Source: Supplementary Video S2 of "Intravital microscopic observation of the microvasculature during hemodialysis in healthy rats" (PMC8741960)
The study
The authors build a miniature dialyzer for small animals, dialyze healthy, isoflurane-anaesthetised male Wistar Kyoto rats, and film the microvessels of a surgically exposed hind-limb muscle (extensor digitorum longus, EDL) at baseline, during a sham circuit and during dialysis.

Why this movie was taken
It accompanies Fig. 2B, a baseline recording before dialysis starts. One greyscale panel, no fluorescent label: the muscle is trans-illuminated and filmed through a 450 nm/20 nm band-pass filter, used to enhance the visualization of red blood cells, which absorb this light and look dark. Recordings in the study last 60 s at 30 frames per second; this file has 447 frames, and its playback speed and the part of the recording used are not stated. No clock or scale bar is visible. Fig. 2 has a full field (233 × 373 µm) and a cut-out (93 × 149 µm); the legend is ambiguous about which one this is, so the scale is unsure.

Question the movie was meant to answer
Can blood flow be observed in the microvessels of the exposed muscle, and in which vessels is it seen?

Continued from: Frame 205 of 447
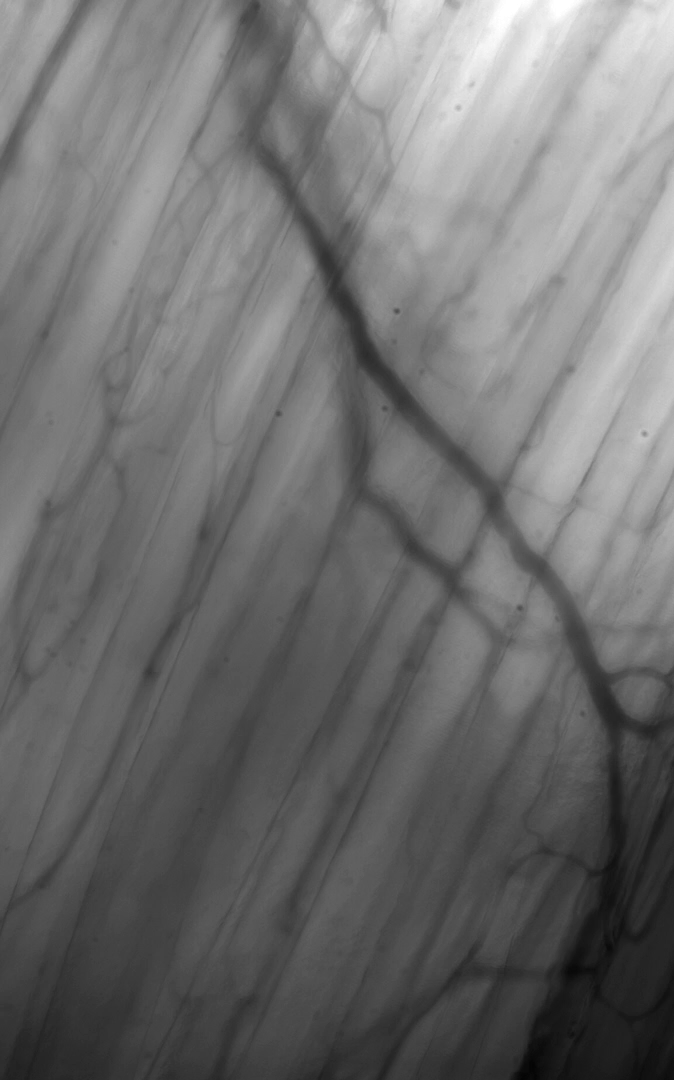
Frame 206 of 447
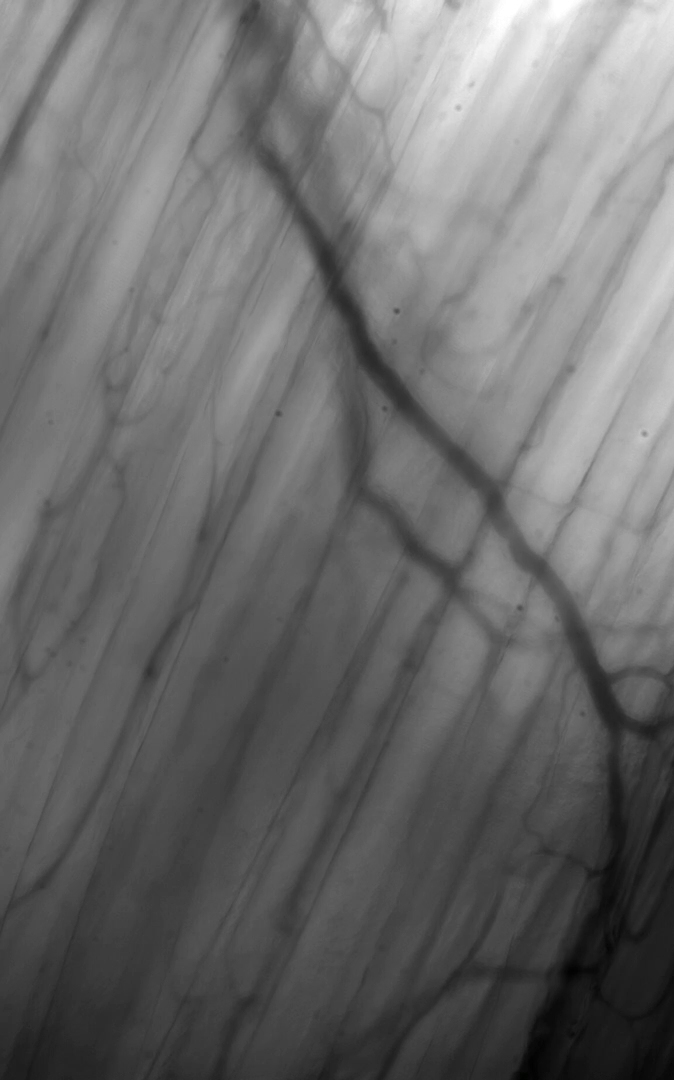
The plasma gap in the fine arch moves one step closer to the venule. The stretch that was pale in the last frame darkens again and the next stretch pales, so the arch is not fading but carrying its gap onward. At this pace it crosses the arch in about three steps.

Left of the venule, the fine link at the foot of a lengthwise capillary almost disappears and part of a cross-link pales, while the small ring and the fibre edges around it stay about as sharp as before. That fits gaps passing in separate capillaries better than the whole muscle moving in depth. The sideways breathing twitch has not begun in this step.

On the brighter side, the lower arc of the curved vessel pales as a sparse stretch rounds it, and the short oblique segment near the outer edge darkens as cells fill it. The venule looks darker only because the previous frame was briefly brighter over the whole field. Its calibre and the companion's are unchanged.

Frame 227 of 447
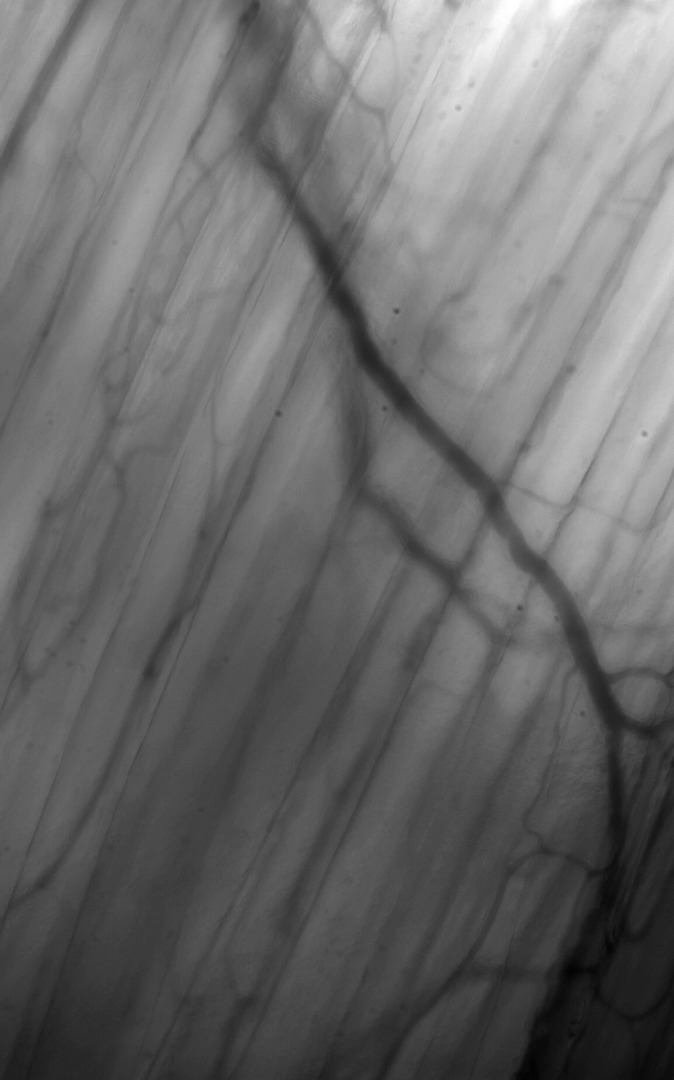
The capillary bed comes back into sharp view while red cells keep draining toward the venule. Fibre edges and vessels sharpen together over the middle of the interval, on both sides of the venule, so part of the recovery of the curved cross-link, the ring and the winding capillary is the muscle returning to its earlier depth. A brief breathing twitch also comes and goes.

Flow explains the rest. The plasma gap in the arch reaches the venule early, its outer limb is dark again behind it, and another gap follows the same way later. A gap crosses the small loop's upper arm, and gaps climb the straight capillary at the venule's upper end. Among the brighter fibres, dark and pale stretches in the curved vessel lie at successive points along the path and keep moving round the bend in the usual sense, so the alternating contrast there has a direction.

Probable leukocytes creep upward along the lower and upper stretches of the venule. Its calibre and the companion's do not change.

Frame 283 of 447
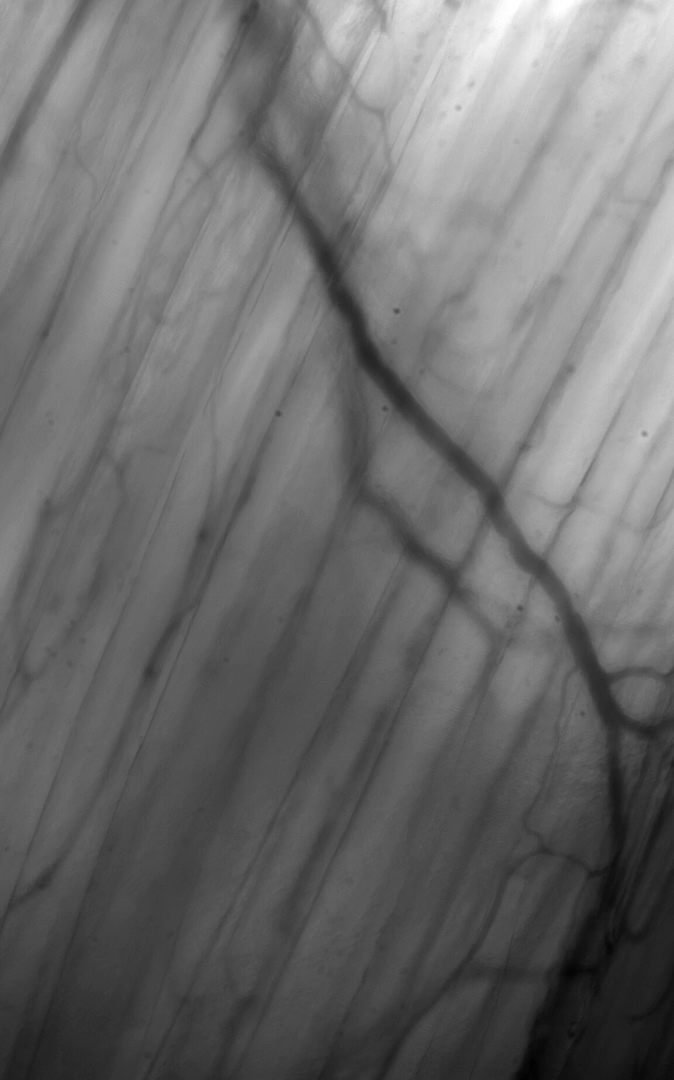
Red cells keep draining toward the venule through capillaries supplied unevenly. In the lengthwise capillary left of the companion, a dense group runs up from the blunt lower end near the close, so the compact spot and the stretch above it end darker. In the capillary below the companion, several gaps climb toward the companion. Among the brighter fibres, a dark spot on a lengthwise vessel disappears as its cells move on. A single red cell crosses the thin curved capillary, once more toward the crosswise vessel.

Gaps repeatedly cross the small loop's upper arm and the arch, all toward the venule. Passing gaps therefore account for much of the paling and recovery in these fine vessels. The capillary ring left of the venule also pales near the end as a gap reaches it. Fibre edges stay sharp apart from the brief breathing twitch, so a lasting depth shift is not needed.

Two or more pale bodies roll up the venule's wall, one along its lower stretch and one near its upper end, at a few hundredths of the red-cell speed. The venule and companion keep their calibre.

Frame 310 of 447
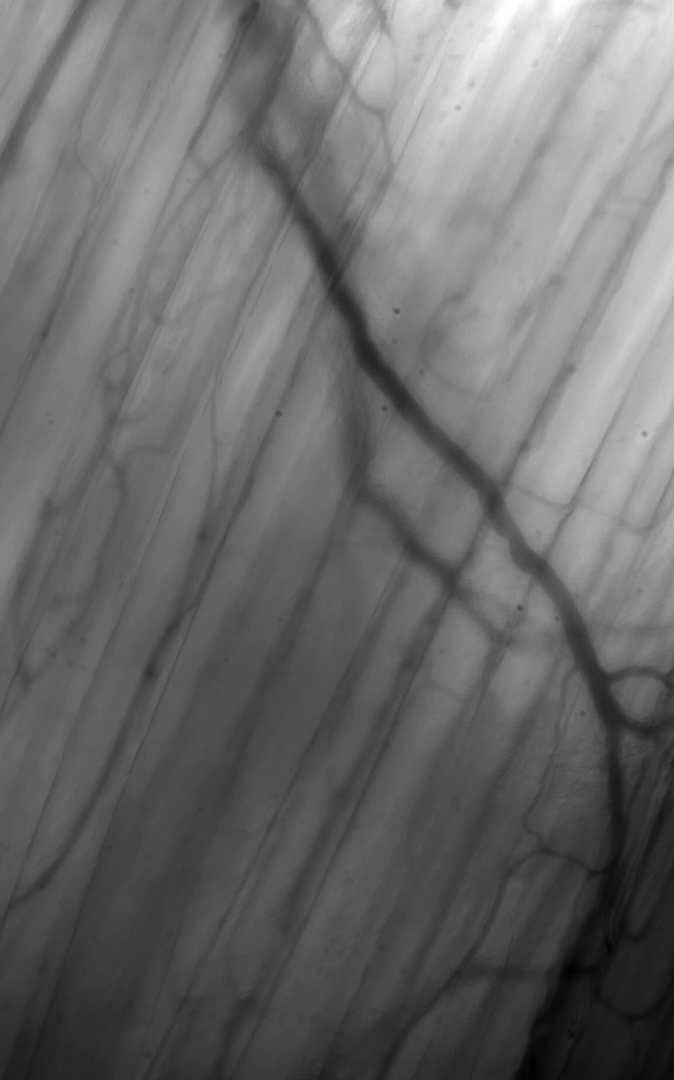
The dense group in the lengthwise capillary left of the companion completes its run toward the venule's upper end, which is why the upper dark spot weakens after it has passed. The stretch nearer the edge of the field becomes an even dark line as new cells arrive along it.

Left of the venule, the small ring and its cross-links are pale at first because plasma gaps are passing, and regain definition early as red cells refill them. A brief breathing twitch falls in the same frames and softens them a little, but it is over in about eight frames and leaves the fibre edges as sharp as before. The hooked capillary near the venule's upper end sharpens and softens again as its cell content varies.

Gaps cross the small loop's upper arm twice and the arch more than once, and a broad gap climbs the straight capillary at the venule's upper end. Every one is followed by cells, so none of the losses is closure. The venule and companion keep their calibre.

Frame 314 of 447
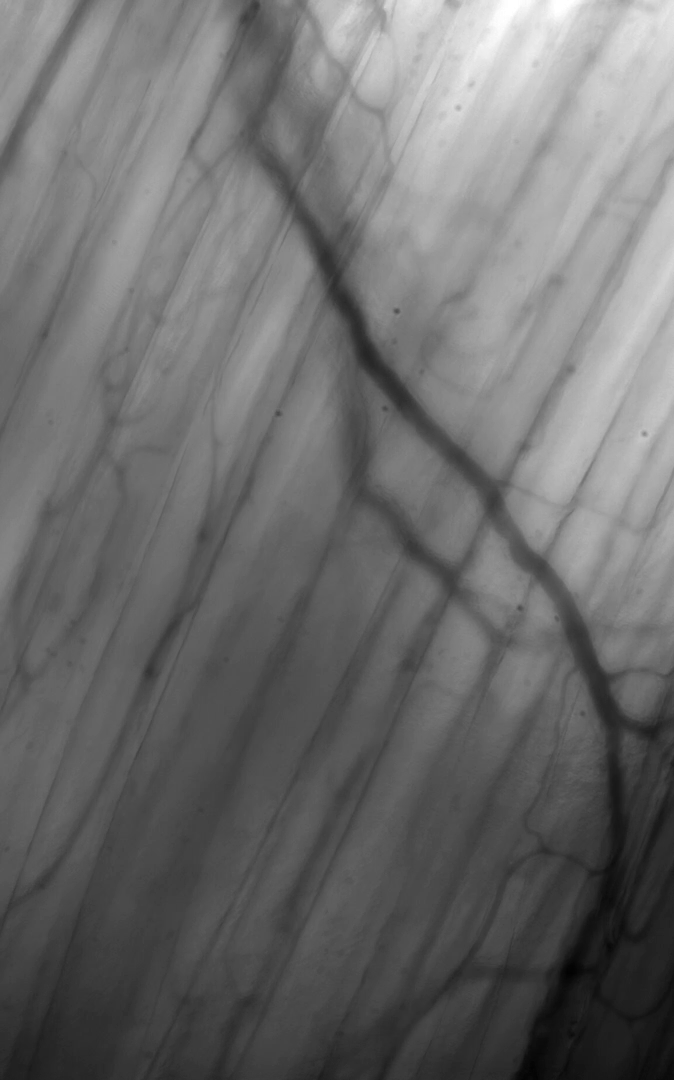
A plasma gap enters the upper arm of the small loop at the end farther from the venule and moves toward the venule. The arm is thick and dark at first, pales at its outer end, and is thin and pale along its whole length one frame later, while the lower arm stays dark. Flow in both arms is toward the venule, so they are two parallel routes that rejoin there, and red cells were shared unequally between them where they part upstream. Unequal sharing at branches is usual in other microvascular beds. The narrow column is plasma replacing cells and does not show a constricted wall.

On the brighter side, short segments of the curved vessel darken as cell groups arrive. The ring left of the venule looks a little softer, with fibre edges only slightly changed and no breathing twitch in progress.

The venule and companion keep their calibre and filling.

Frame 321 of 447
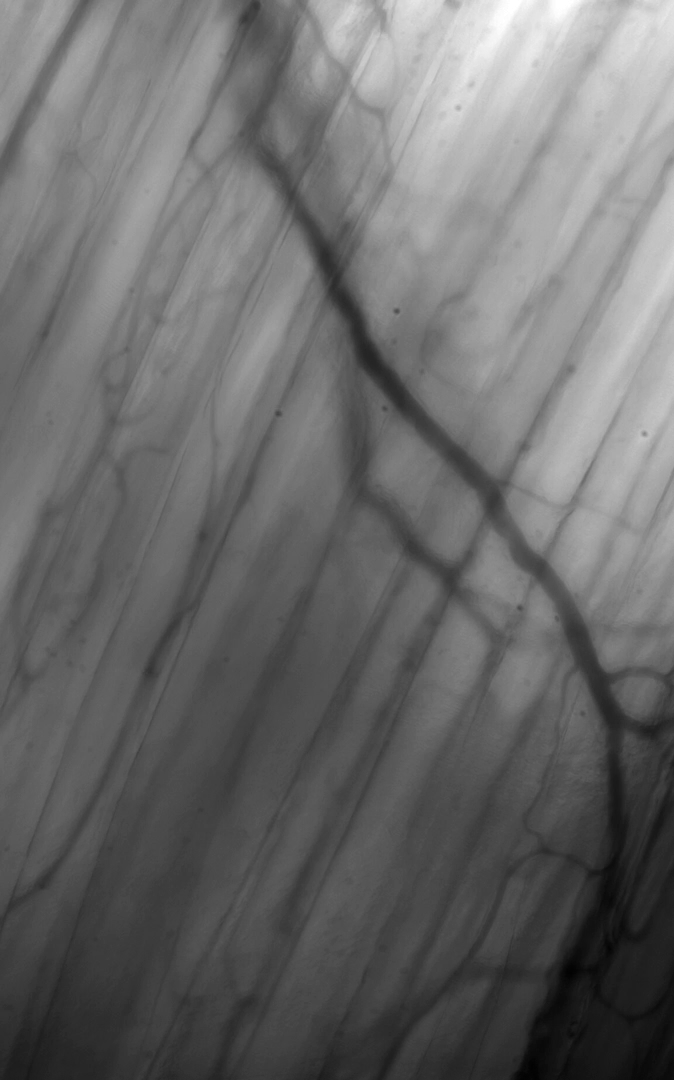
Red cells refill the upper arm of the small loop from its outer end toward the venule. The arm is thinnest one frame into the interval, then a dark front enters at the outer end and the arm is thick and dark one to two frames later. It thins slightly again at the close. The lower arm, dark until then, pales for about a frame while the upper arm is full, so the two routes take turns carrying the sparser blood. Such quick exchange is a matter of how cells are shared at the branch, not of closing walls.

Below the companion, a dark spot in a lengthwise capillary becomes less distinct as its cells move up. Left of the venule, the ring and curved cross-links read more clearly. Gaps cross the arch toward the venule.

One pale body creeps along the middle of the venule, probably a leukocyte. No breathing twitch falls in these frames, and the venule and companion keep their calibre.

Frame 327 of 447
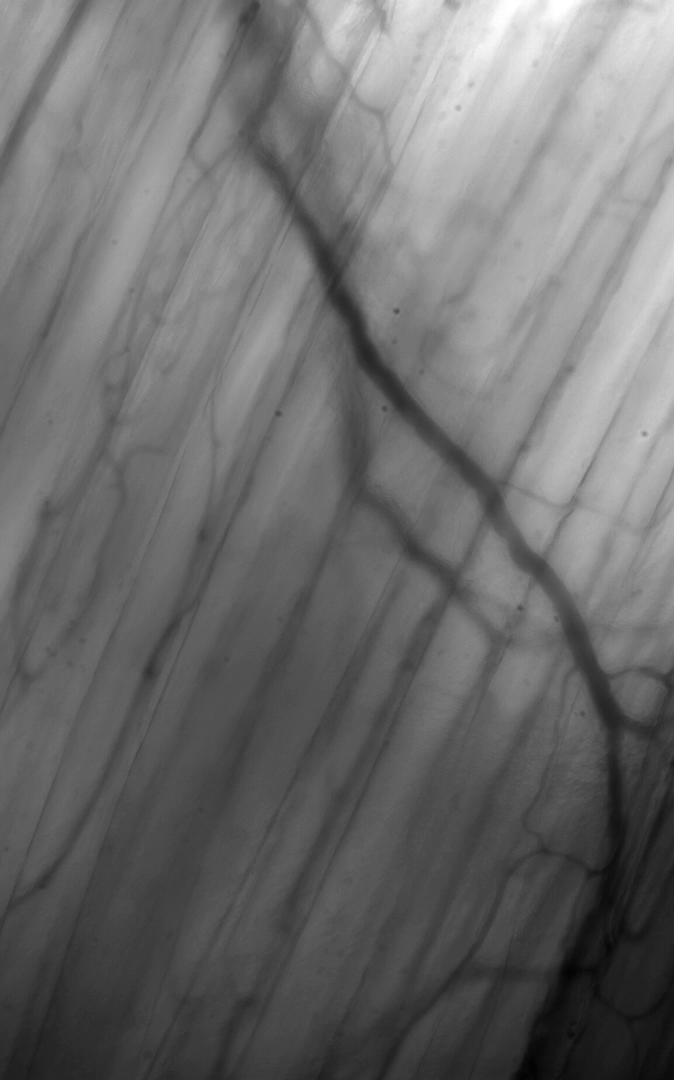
A second plasma gap crosses the upper arm of the small loop, and the arm is darkening again by the end while the lower arm starts to pale. The two arms therefore receive sparse blood at slightly different moments rather than fading together, which supports uneven sharing of cells at their upstream branch.

Another single red cell enters the thin curved capillary from the small-loop end. In the curved vessel on the brighter side, the bend and lower arc lose contrast as a sparse stretch passes, and the fine crosswise vessel lower on that side ends clearer as cells run in toward the venule.

The muscle is in the middle of a breathing twitch by the end, displaced sideways by a fraction of a micrometre. This explains the paired pale and dark rims that appear along the venule and companion, and the slight change in the winding capillary far to the left. It is not a change in filling. The small ring stays open and readable, and calibres are steady.

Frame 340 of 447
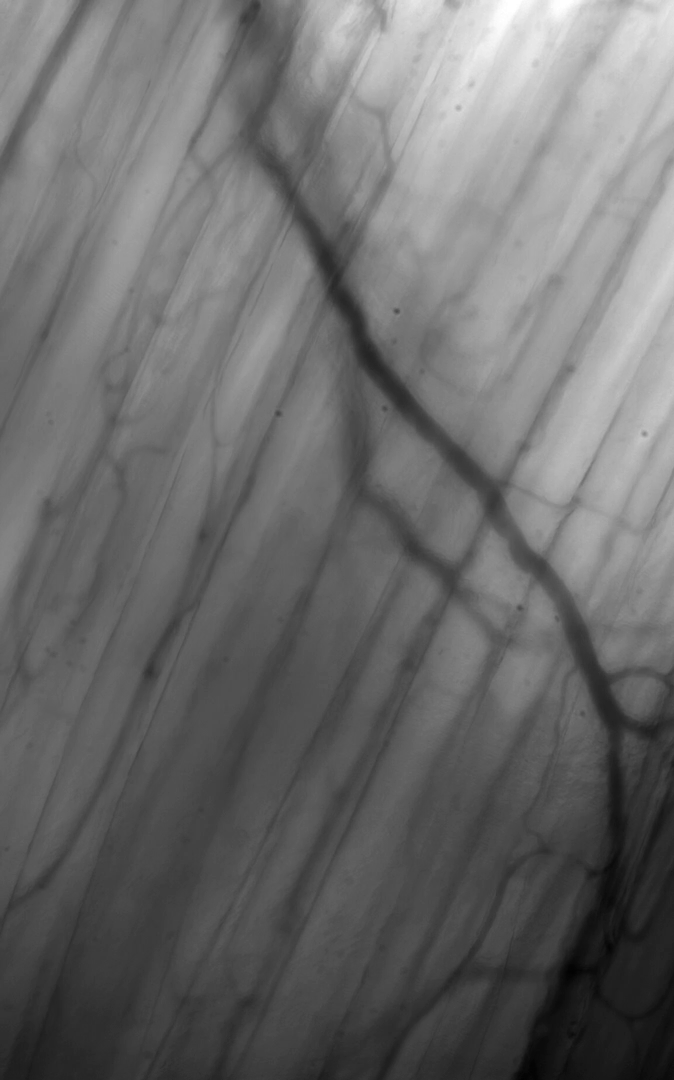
A denser stretch of red cells sweeps up the whole venule in about seven frames, darkening the lower end first and the upper end last. This is the clearest single view of its stream: blood enters from the small-loop end and leaves at the upper end, at roughly 0.7 to 1 mm/s if the file plays at 30 frames per second and shows the larger field. In the same stretch a pale body creeps upward at a small fraction of that speed, probably a rolling leukocyte.

The curved vessel on the brighter side regains contrast as cells round its bend. Two separate red cells move along the thin curved capillary toward the crosswise vessel. The arch grows paler at the close because a plasma gap is crossing it toward the venule, and a gap also passes the fine looping vessel beside the upper end.

The breathing twitch ends early in the interval. It moved the tissue sideways by well under a micrometre and left no lasting change in focus, so tilting of the muscle is not needed to explain the opposite changes. The ring and the loop stay readable, and calibres are steady.

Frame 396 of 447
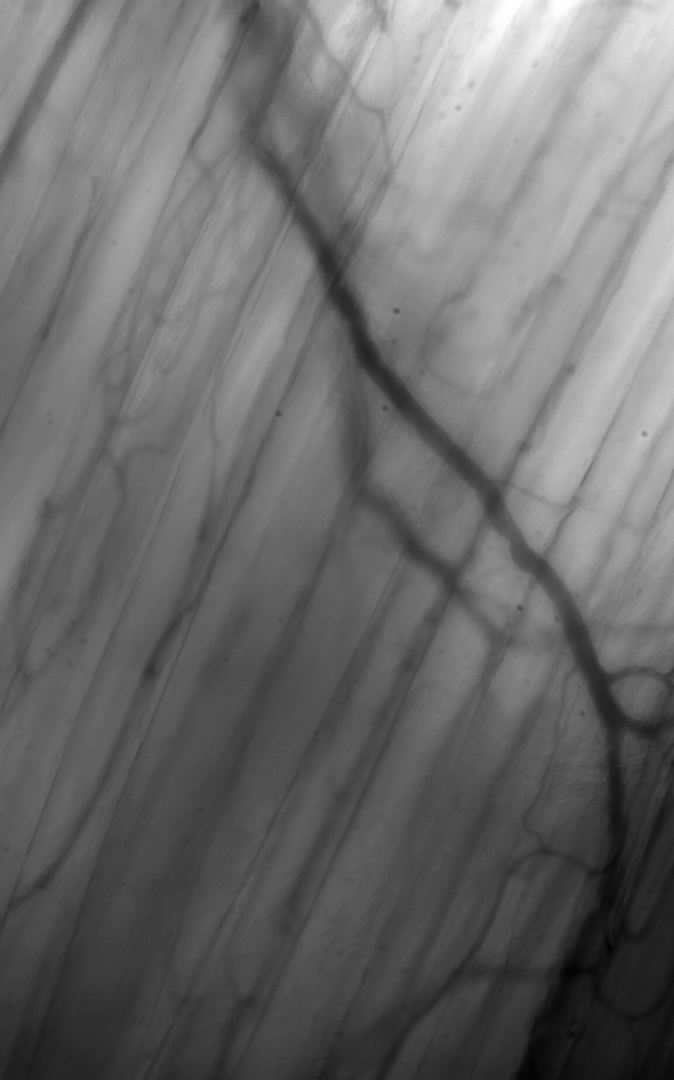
A train of red cells moves along the thin curved capillary from the small loop to the crosswise vessel. Its front can be followed continuously: it enters at the small-loop end, climbs the curve, reaches the crosswise vessel about twelve frames later, and its tail clears soon after. Continuous travel of front and tail rules out a sloping vessel passing through focus. At about 0.06 mm/s, on the larger field and 30 frames per second, it is roughly ten times slower than the faster capillaries nearby. Before and after the train this capillary carries mainly plasma.

The crosswise vessel darkens as the train arrives and pales once it has gone. Its cells run on toward the oblique vessel, so this capillary is a feeder of a collecting venule.

Two pale bodies roll along the venule's upper stretch, one behind the other, covering in this interval what red cells cross in one or two frames. They are probably leukocytes. Gaps continue in the arch and the loop's upper arm. One breathing twitch passes midway without lasting loss of focus. The venule and companion keep their calibre.

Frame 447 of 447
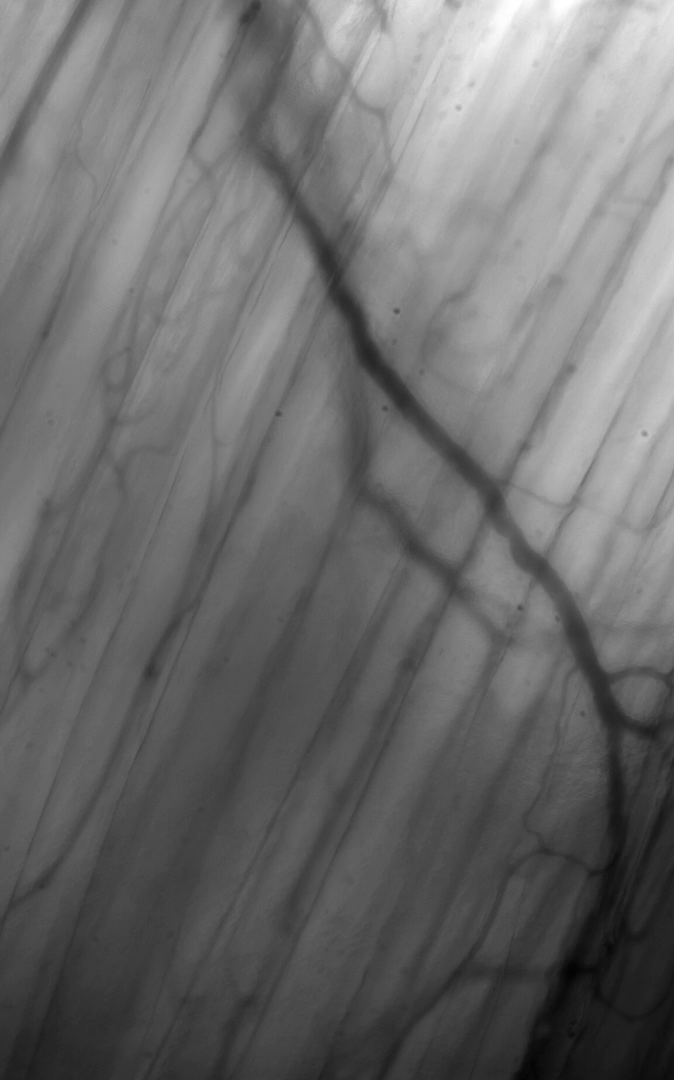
Red cells keep flowing to the end of the recording, all toward the same collecting venule. Two separate red cells cross the thin curved capillary toward the crosswise vessel early on, confirming the sense in which its earlier train moved, and the outer crosswise vessel is a continuous line again by the end. In the lengthwise capillary left of the companion, groups still emerge from the blunt lower end and run up, so the dark spot loses contrast as cells move on. Late in the interval a gap climbs the straight capillary at the venule's upper end.

The small loop's upper arm now stays evenly filled, without the gaps that crossed it so often before. A pale body in the upper venule almost stops, as a leukocyte held more firmly at the wall would.

The breathing twitch occurs twice, at its usual spacing, and accounts for only brief softening of the capillaries to the left. The venule and companion end without lasting change in calibre. At baseline, blood flow is therefore visible in the capillaries, in the companion and in the venule, and it runs from capillaries into the venule and up it.

